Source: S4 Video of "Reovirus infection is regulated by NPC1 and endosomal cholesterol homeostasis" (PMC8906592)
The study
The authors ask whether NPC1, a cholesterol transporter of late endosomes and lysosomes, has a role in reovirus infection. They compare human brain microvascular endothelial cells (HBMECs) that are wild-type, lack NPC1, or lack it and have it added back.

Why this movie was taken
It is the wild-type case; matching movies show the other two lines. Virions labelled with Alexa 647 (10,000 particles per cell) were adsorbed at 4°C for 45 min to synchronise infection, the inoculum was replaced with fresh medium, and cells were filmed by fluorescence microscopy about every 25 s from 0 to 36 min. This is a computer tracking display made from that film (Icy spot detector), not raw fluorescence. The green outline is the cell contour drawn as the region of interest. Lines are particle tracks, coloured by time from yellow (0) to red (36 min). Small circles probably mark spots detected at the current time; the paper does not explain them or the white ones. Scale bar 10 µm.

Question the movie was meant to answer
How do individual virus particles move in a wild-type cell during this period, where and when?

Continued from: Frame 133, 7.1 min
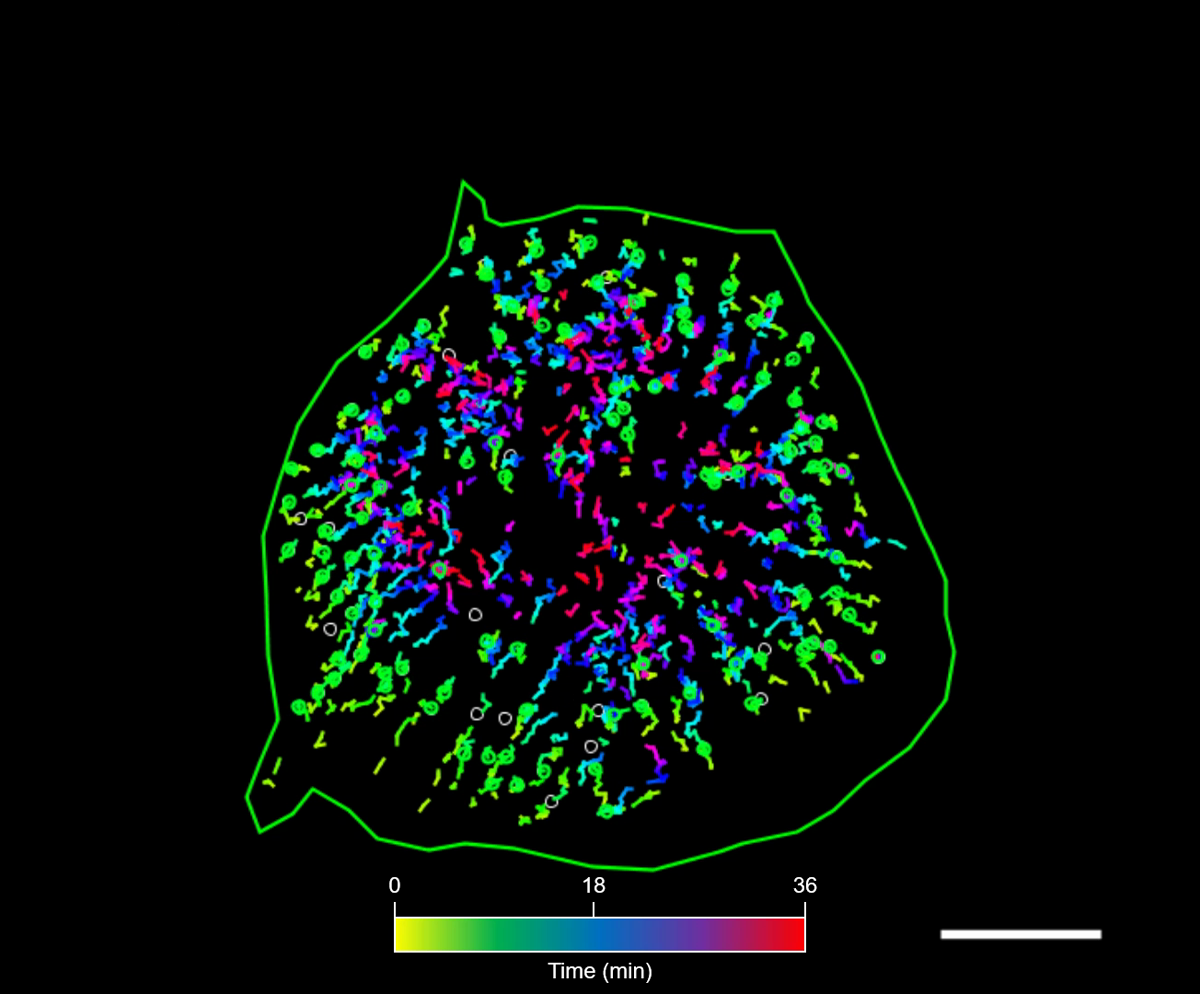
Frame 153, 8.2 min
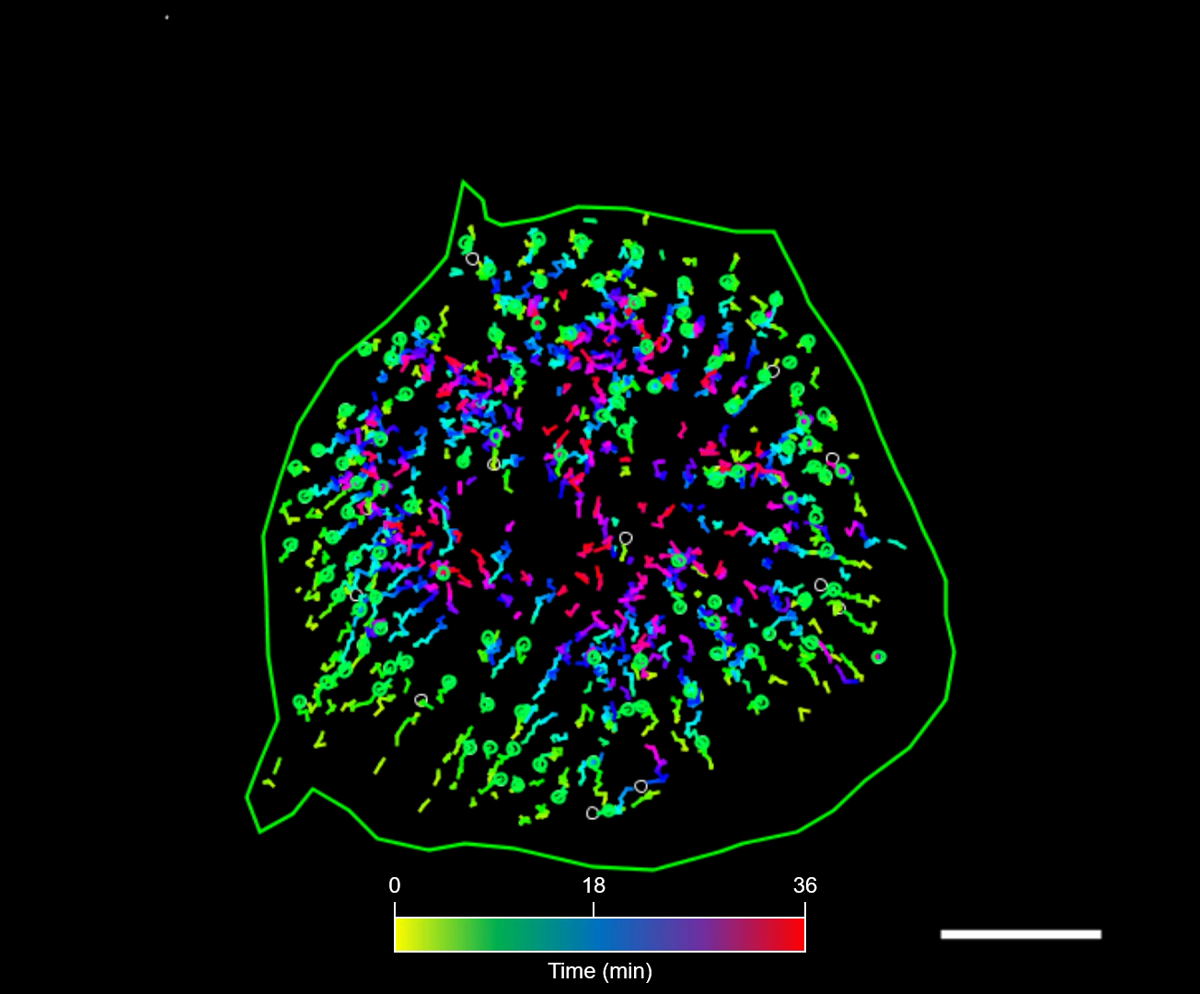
Slow inward transport continues without speeding up. Behind the pointed lower corner and along the lower margin, many viruses advance about 0.5 to 0.8 µm in 0.9 min, roughly 9 to 16 nm/s, along converging paths. Along the upper margin they mostly jitter, some slightly outward, so the regional difference noted earlier persists. Viruses along the right margin are mixed: one moves about 0.7 µm inward, while two stay fixed.

In CHO cells expressing JAM-A, clathrin gathers around reovirus-coated nanoparticles within about 50 s of contact (PMC8041799), so some of these virions may already be inside endosomes. Nothing here marks that step: an internalised particle need not speed up at once, and a drifting one may still be outside on a receptor.

Deep in the cell, several tracked viruses barely move, as paused endosomes or surface-bound virions would. Other tracks start there without a visible approach from the edge, so they do not demonstrate delivery. No long directed run is tracked.

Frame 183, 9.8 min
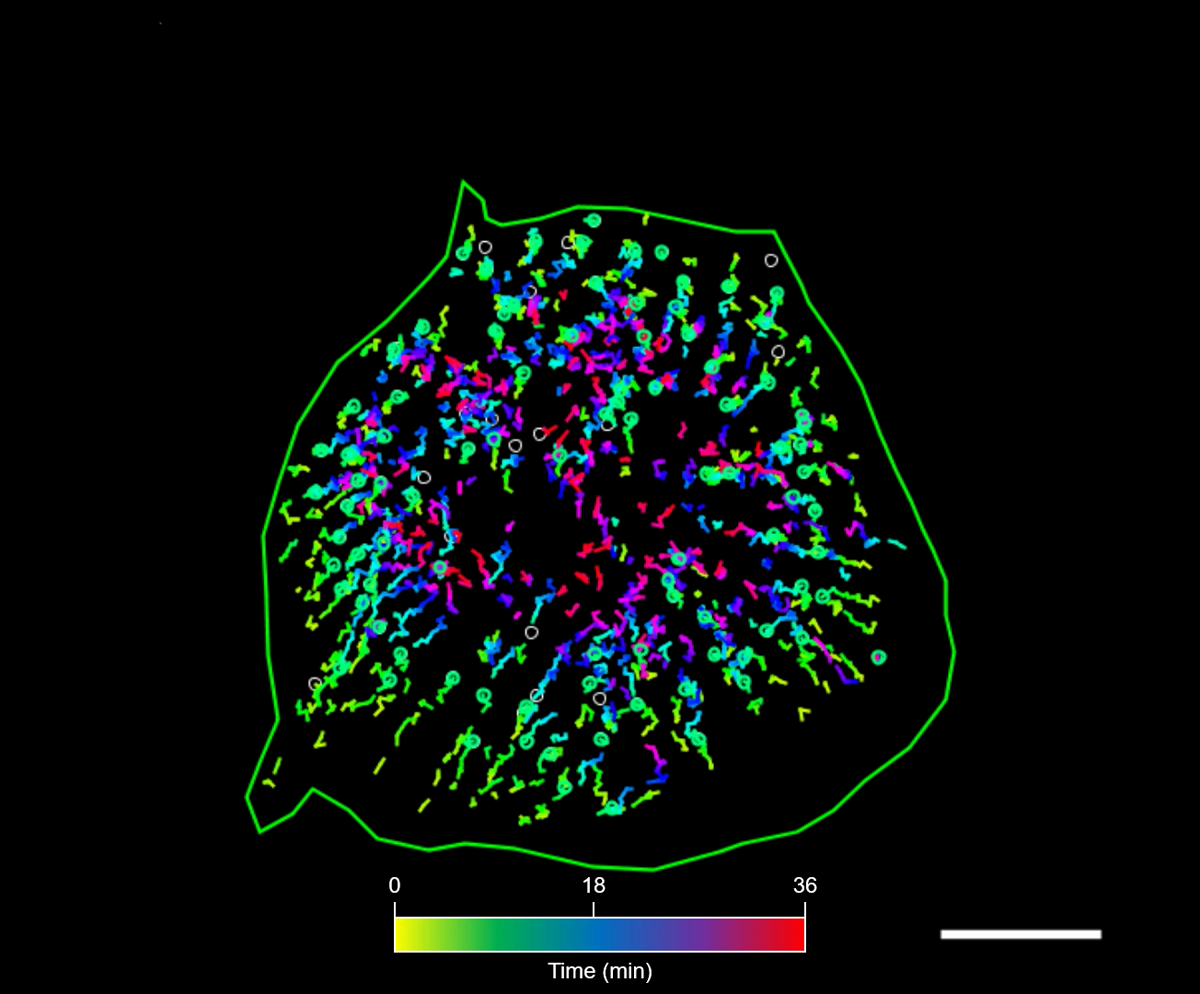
The cell keeps drawing virus inward at much the same slow pace, and it has now pulled its cytoplasm clear of the pointed lower corner. Along the lower margin, several viruses advance about 0.6 to 1.3 µm in 1.3 min, roughly 8 to 16 nm/s, and a few at the right margin move 0.7 µm or more inward. In brightfield of the same cell (S1 Video), the granular cytoplasm behind the corner ends about 6 µm nearer the centre than at the start, and virus has retreated with it. Most upper-margin viruses still only jitter. The fixed one at the far right now lies outside the granular cytoplasm, as a virion stuck to matrix or to a thin remaining sheet would.

Some of the clearing is also tracking loss: near the pointed corner, one track stops, but successive unlinked spots continue about 1.5 µm inward, so that virus probably kept travelling.

Deeper in, motion is mixed: one virus moves about 0.7 to 0.9 µm toward the centre, and another steps a similar distance away from it. Outward movement would fit an endosome reversing, perhaps under kinesin; with neither motors nor microtubules labelled, this is a guess, and surface drift remains possible.

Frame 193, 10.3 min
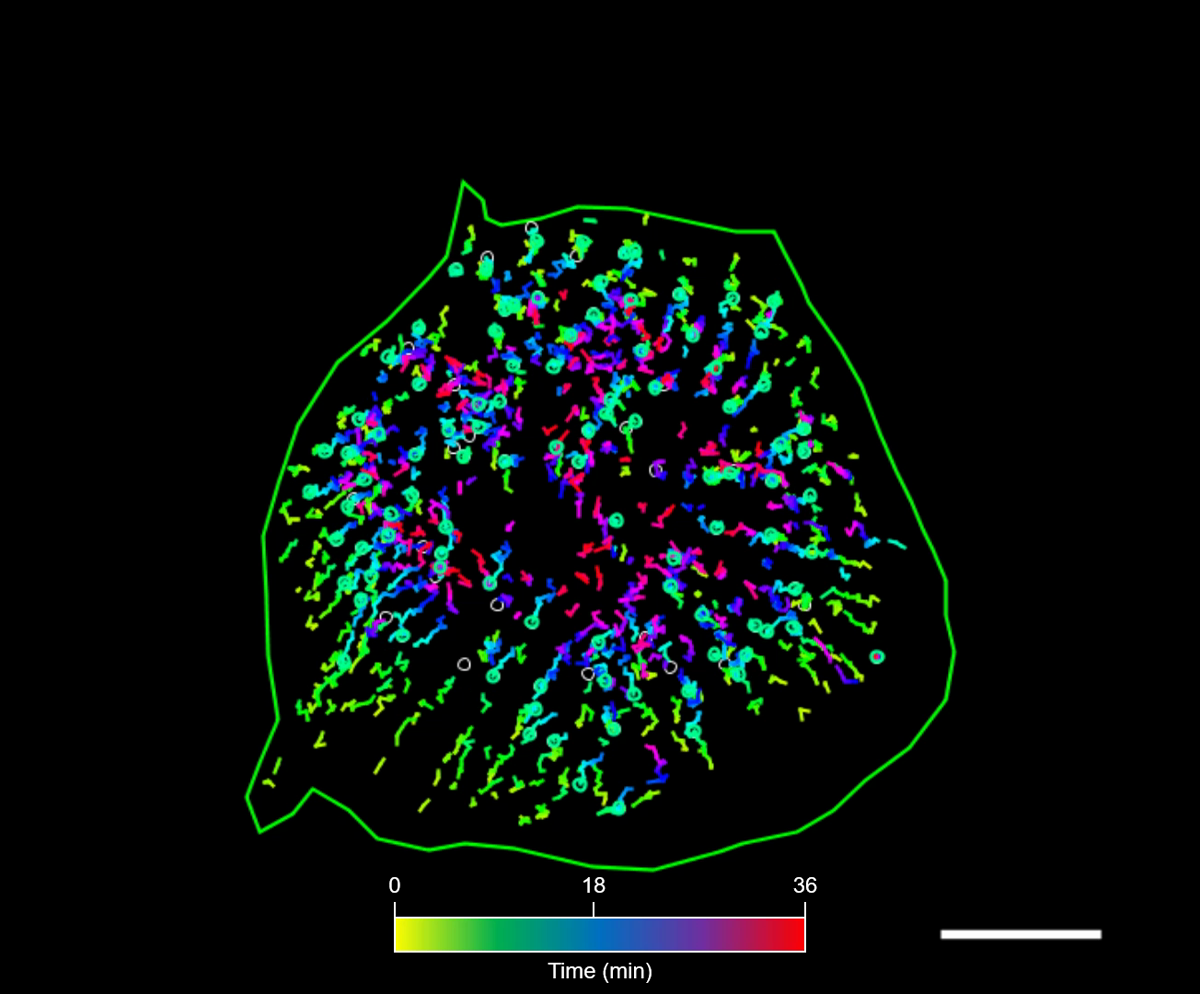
Virus keeps moving inward behind the lower margin at the same slow pace. Several tracked particles there advance about 0.5 to 0.9 µm, but this one step of the film is longer than its neighbours: the clock on the same cell's raw film (S1 Video) shows nearly 1.8 min without an image. The true speed is therefore about 5 to 9 nm/s, with no acceleration. The cell body shrinks further during the pause, its edge drawing in behind the pointed corner and on several other sides. The virion at the far right remains fixed.

The breaks between tracks have the same cause. Behind the lower margin, one particle loses its track as an unlinked spot appears about 1.2 µm ahead on its line, and a neighbour's track ends while a new one starts about 1.3 µm further in. If each pair is one virus, these viruses moved at only about 11 to 12 nm/s, so they give no sign of motor-driven runs.

Several tracks also begin deeper in the cell. Two lie beside earlier unlinked spots, so those viruses were probably already there; the others have no visible approach. Total fluorescence drops by about a quarter across the pause, so a change of focus or illumination may also have altered what is detected.

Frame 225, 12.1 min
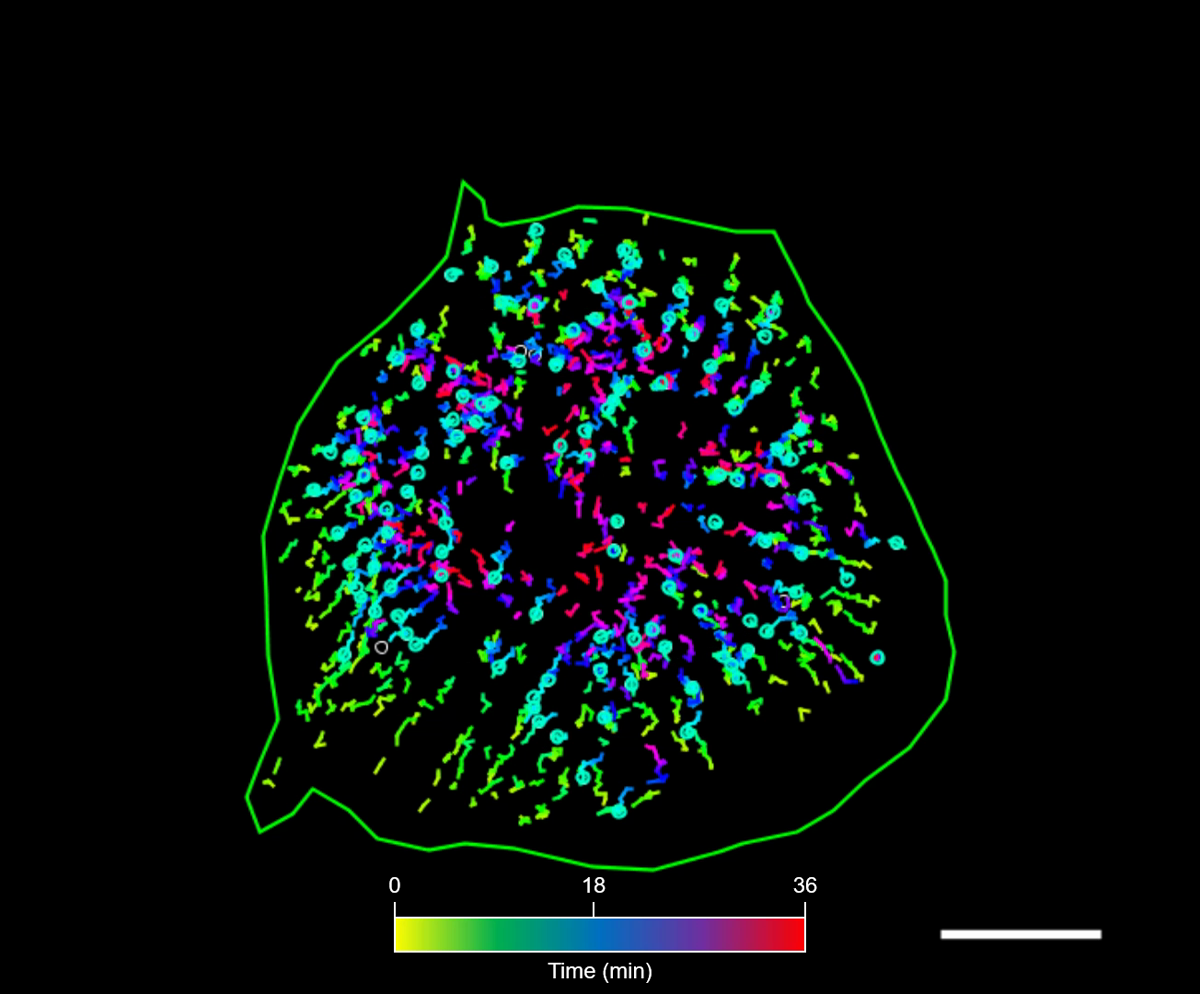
The cell is still drawing virus inward at much the same pace. Behind the lower margin, particles mostly advance about 0.5 to 0.9 µm in 1.3 min, roughly 6 to 12 nm/s, while the fixed one at the far right stays put. In brightfield of the same cell (S1 Video), the edge of the granular cytoplasm recedes by less than about half a micrometre meanwhile, so some of these viruses may be moving slightly farther than the margin that carries them. Receptor-coupled surface flow and pause-filled endosome transport remain equally open for that remainder.

One virus newly tracked near the right margin edges about 0.4 µm inward. With no inoculum left, it was probably already bound but undetected, so clearing of the periphery is not uniform. Deep in the cell, another track begins near the centre without a visible approach, and again does not prove delivery.

One unlinked spot behind the lower margin shifts only about 0.2 and then 0.7 µm between successive positions before vanishing. Missing a track is thus not a sign of speed.

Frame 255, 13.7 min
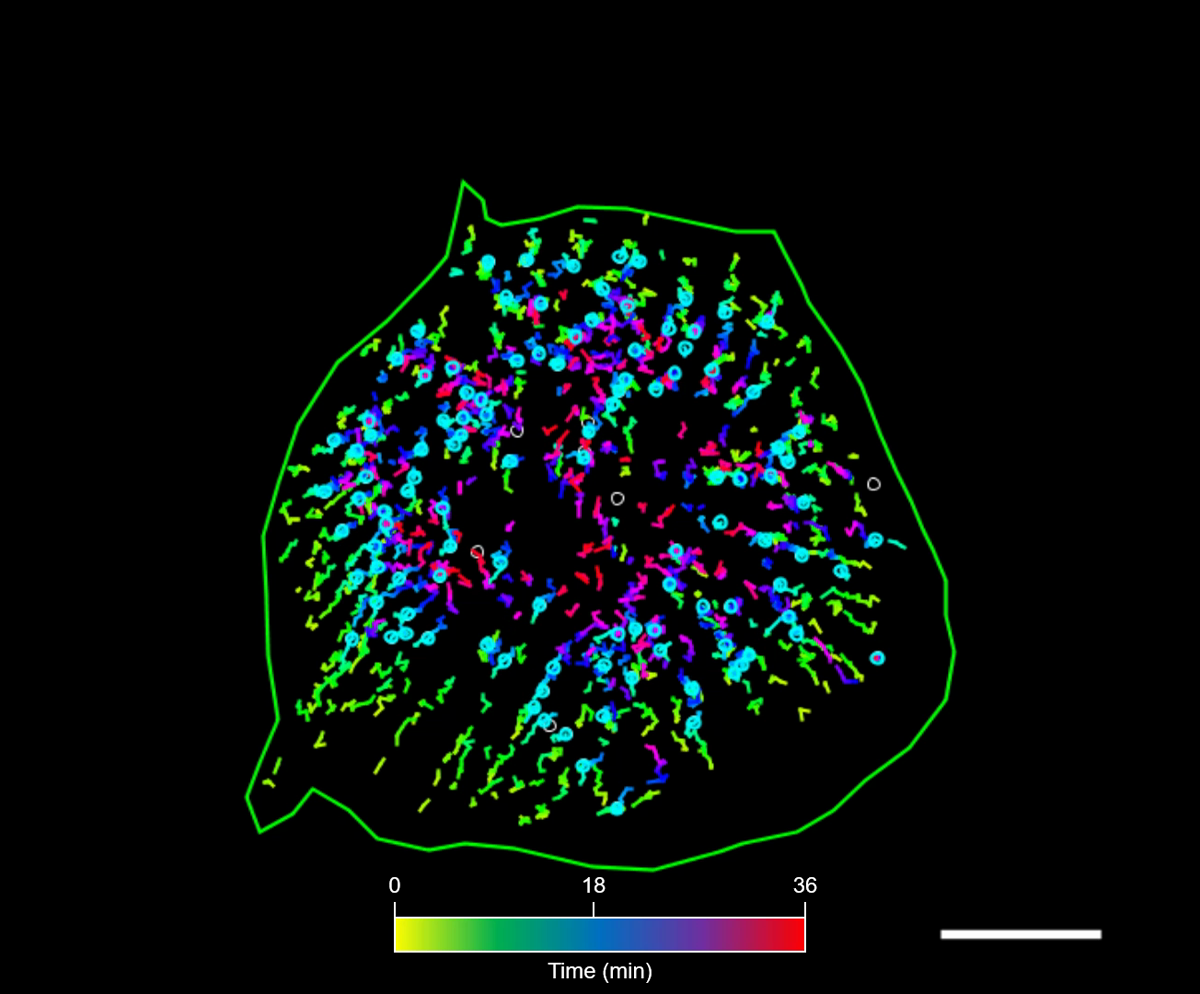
The cell is still drawing virus inward slowly, and now it moves some of the outermost particles. The virus first tracked near the right margin advances about 1.3 µm in 1.35 min, roughly 16 nm/s, while the fixed one below it does not move. Behind the pointed lower corner, several advance about 0.8 to 1 µm as the granular cytoplasm there recedes by a similar distance in brightfield of the same cell (S1 Video), but the outermost one at the lower margin barely shifts. Such different neighbours suggest uneven coupling to a retracting surface or a mix of surface virions and endosomes.

Two tracks near the cell centre end. An unlinked spot lies about 1 µm from one ending, so that virus may have continued; focus loss could also end a track, and neither ending shows core release.

Several unlinked spots stay within about half a micrometre and then become tracked, so many were slow viruses. One near the centre may instead shift about 1.6 µm between successive positions, toward the side, as a short endosome run might, but its identity is uncertain.

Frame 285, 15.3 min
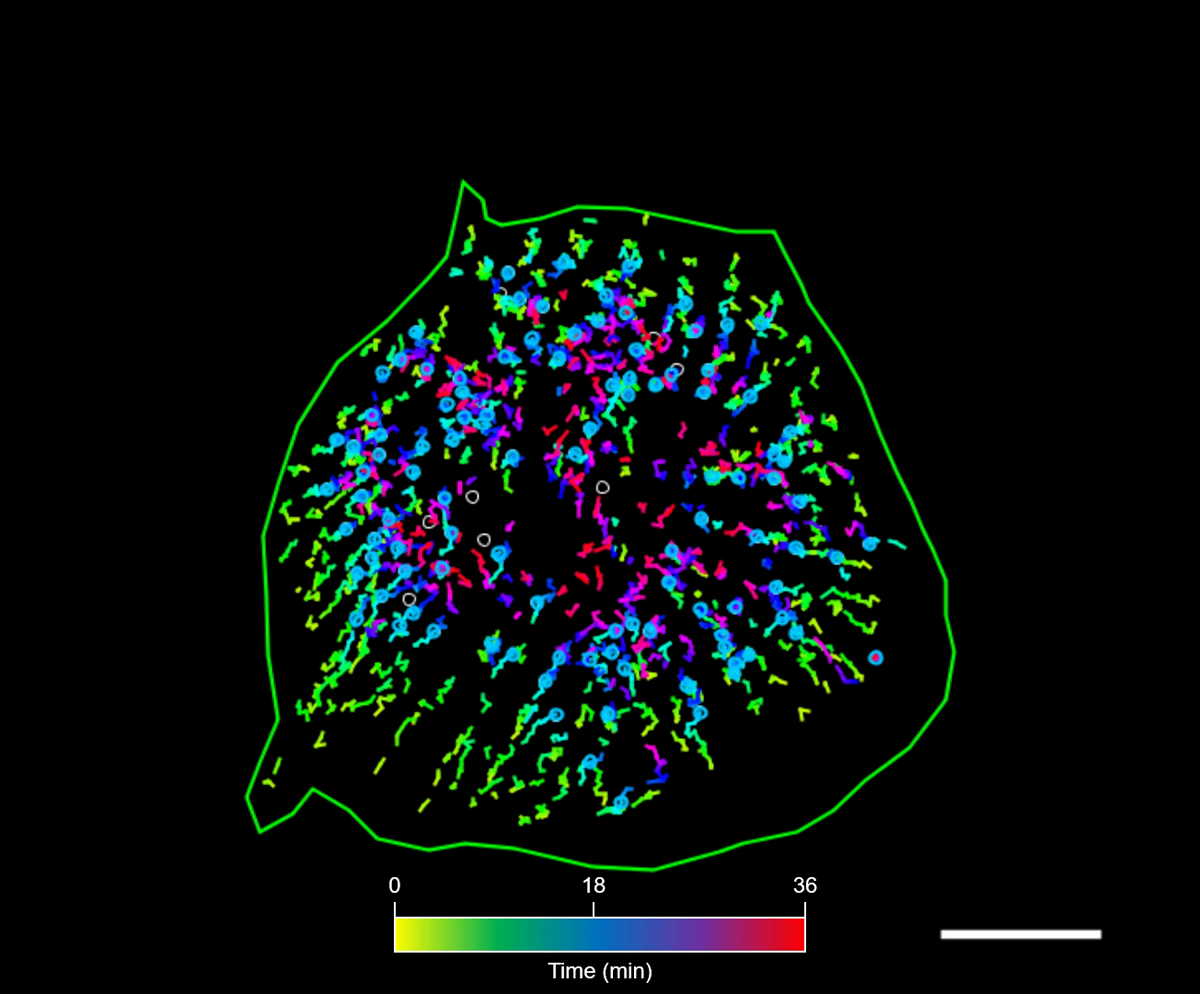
The cell still carries virus inward slowly, now with clearer signs that individual particles move unevenly. Right of centre, one tracked virus gains about 1.1 µm, nearly all in one 27 s step (about 40 nm/s), then almost stops. Such a step and pause fits a short endosome run better than steady flow, although one event cannot settle it. Most viruses behind the lower margin advance only 0.4 to 0.8 µm in 1.3 min, and the fixed one at the far right stays put. The edge of the granular cytoplasm hardly moves meanwhile in brightfield of the same cell (S1 Video), so this small advance is probably movement relative to the cell, not retraction of it.

In the inner zone left of centre, several viruses shift 0.5 to 0.8 µm roughly parallel to the edge of the sparsely occupied centre rather than into it. Brightfield places the nucleus beneath much of that empty zone, so they are probably skirting it. Several unlinked spots appear there too, and three stay nearly still for half a minute, like paused endosomes or surface virions, without showing arrival.

The upper rim holds slightly fewer tracked viruses, but some tracks there simply end, so this does not prove inward transport or uptake.

